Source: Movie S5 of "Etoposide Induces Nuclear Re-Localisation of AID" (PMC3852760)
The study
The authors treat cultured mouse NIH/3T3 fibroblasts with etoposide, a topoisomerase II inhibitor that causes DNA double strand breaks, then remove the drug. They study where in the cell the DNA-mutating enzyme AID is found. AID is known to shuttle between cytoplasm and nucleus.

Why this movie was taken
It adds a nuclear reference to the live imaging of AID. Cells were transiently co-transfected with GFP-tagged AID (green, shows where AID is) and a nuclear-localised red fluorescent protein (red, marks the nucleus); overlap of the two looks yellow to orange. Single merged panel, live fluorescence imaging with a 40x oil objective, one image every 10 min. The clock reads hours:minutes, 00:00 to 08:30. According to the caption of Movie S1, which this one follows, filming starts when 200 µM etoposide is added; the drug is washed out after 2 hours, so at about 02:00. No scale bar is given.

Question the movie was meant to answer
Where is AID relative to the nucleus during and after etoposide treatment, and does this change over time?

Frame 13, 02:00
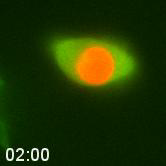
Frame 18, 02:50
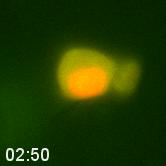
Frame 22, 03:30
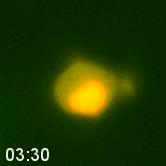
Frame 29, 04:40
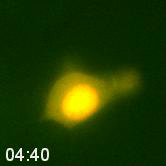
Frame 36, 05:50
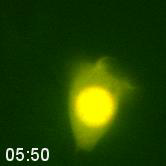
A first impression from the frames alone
AID concentrates in the nucleus while the nuclear reporter is least confined. Seen: from 02:50 to 04:20 AID rises over the nucleus and falls in cytoplasm, while the reporter's share of the cytoplasm climbs to its peak. A shared leak would level both proteins, and a general import failure should hinder AID as well. Inference: AID may be held by binding inside the nucleus, lose its cytoplasmic anchor, or lose CRM1 export while its import persists. Disturbed transport might itself expose AID to a nuclear binding site, so that accumulation is diffusion and capture and not regulated import.

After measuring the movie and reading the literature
Enzyme enters nucleus while nuclear marker spills out
In the one drug-treated cell filmed with a nuclear marker, the enzyme AID gathered in the nucleus while the marker spilled, slowly and reversibly, into the rest of the cell, so a leak shared by both proteins cannot alone explain AID's move; the cause was not tested.

What could not be tested comes first. Only one cell in this paper's movies carries a usable nuclear marker, there is no undrugged or GFP-alone control, and the marker's nuclear signal is clipped in every frame. The one control available, a neighbour partly in view, came out partly against a cell-specific leak: it too gains red relative to green from about 02:00, up to 0.45.

Within those limits, two things are seen in 1 of 1 cell. First, AID does what the paper reports. It starts brighter in the cytoplasm, reaches equality at about 02:30, and between 02:50 and 04:40 its nuclear signal rises at every step while the cytoplasm dims. AID gain is visible in all four companion movies, though not in every cell.

Second, the red NLS-mCherry appears in the cytoplasm. Cytosolic red per green, corrected for glare, climbs from about 0.1 to 0.6 at washout, 1.25 at 02:50 and 1.5 at 03:50-04:20, then declines to 0.6 by 08:30. Two separate measurements agree. At the plateau it is nearly the same near and far from the nucleus, and blebs contain it, so glare and cell thickness do not explain it. The neighbour's gain means up to about a third of the 02:50 value could be a shared optical or expression change.

One part of the first reading fails. Absolute cytoplasmic red does not climb through 02:50-04:40: it sits on a plateau near 70 and ends at 58. Most of the rise comes earlier, while AID is still equalising. The order is therefore: both proteins level out, then AID passes equality while red stays out. The levelling phase would suit a shared leak. The second phase would not, so AID needs something selective in this cell.

What that is remains untested. Nuclear binding is one option; loss of CRM1 export, which the paper itself proposes, predicts the same curve. In fixed cells the paper finds nuclear AID with nuclear cyclin B1, and in virus-infected cells a G2/M checkpoint state accompanies a leakier envelope. A reversible, prophase-like weakening of transport is thus a reasonable inference, but this cell's stage is unknown. Freshly made mCherry waiting for import is a serious rival.

The source uses the movie only to say AID stays nuclear; none of the five figures viewed shows the marker. The nearest other paper opened, PMC6411215, shows AID pulses but, in the parts read, no marker spill. What is new is a single-cell observation, worth repeating with unclipped red and GFP alone.

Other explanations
1. AID-selective loss of CRM1 export or a masked NES, as the source proposes, with reporter spill unrelated (stress, rounding). For: known route. Against: timing matches, but in one cell. About 40%.
2. Nuclear binding captures AID. For: AID stays nuclear while red declines. Against: export loss predicts the same curve; no mobility data. About 20%.
3. New NLS-mCherry made or maturing faster than it is imported. For: transient transfection; the neighbour gains red too. Against: the later fall needs import to catch up. About 20%.
4. Shared optical change (red display level, bleed-through, autofluorescence). For: the neighbour gains red/green, up to 0.45. Against: main cell reaches 1.25-1.5; background red stays 5-7; frame 1 bounds bleed-through at about 8%; signal is flat with distance. About 15% as the whole cause; a partial contribution is not excluded.
5. Acute envelope rupture and repair. Against: gradual over 2-3 h at 10 min sampling. About 8%. Movie S4 has one cell with AID filling the nucleus within 10 min and leaving within 20-30 min, without a marker.
6. Apoptotic permeability. Against: the cell respreads and survives to 08:30. About 5%.
Rivals can overlap.

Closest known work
PMC3852760 (opened, source), the nearest: same nuclear AID gain; left as new is only the marker's spill in Movie S5 and its order relative to AID, in one cell.
PMC6411215 (opened in part), nearest other: AID enters HT1080 nuclei in pulses of about 30 min; CRM1 block makes AID nuclear; a red G1 marker (mKO2-CDT1) is used. The parts I read report no marker leak and no etoposide course.
PMC4914351 (passages opened): MMS and H2O2 move AID-GFP but not GFP alone; etoposide had no significant effect in lymphoma cells. This argues against generalising from etoposide here.
PMC9773396 (passages opened): parvovirus infection with G2/M checkpoint activation raises envelope permeability, partly reversed by Cdk1 or caspase-3 inhibitors; no AID.
PMC7184752 (passages opened): review of nuclear protein leakage under apoptotic stress in mouse fibroblasts; no AID.
PMC5418196: abstract only; nuclear cyclin B1 in G2 after damage.

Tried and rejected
Reporter nucleus/cytoplasm ratio: not valid, red clipped. Out-of-cell halo subtraction: few or no outside pixels in most frames after 22; replaced by distance shells and whole-cytosol sums. Summed cytosolic red: scatters with mask size, so only per-pixel values and ratios are used. Neighbour as control: first try blurred; repeated, came out partly against a cell-specific leak. Nuclear red loss from falling halo (58 to 22): focus and rounding change it too, not used. Literature searches: no paper pairing AID entry with spill of a nuclear marker, nor etoposide with reversible NLS-reporter spill; results are limited to titles and abstracts of open papers.

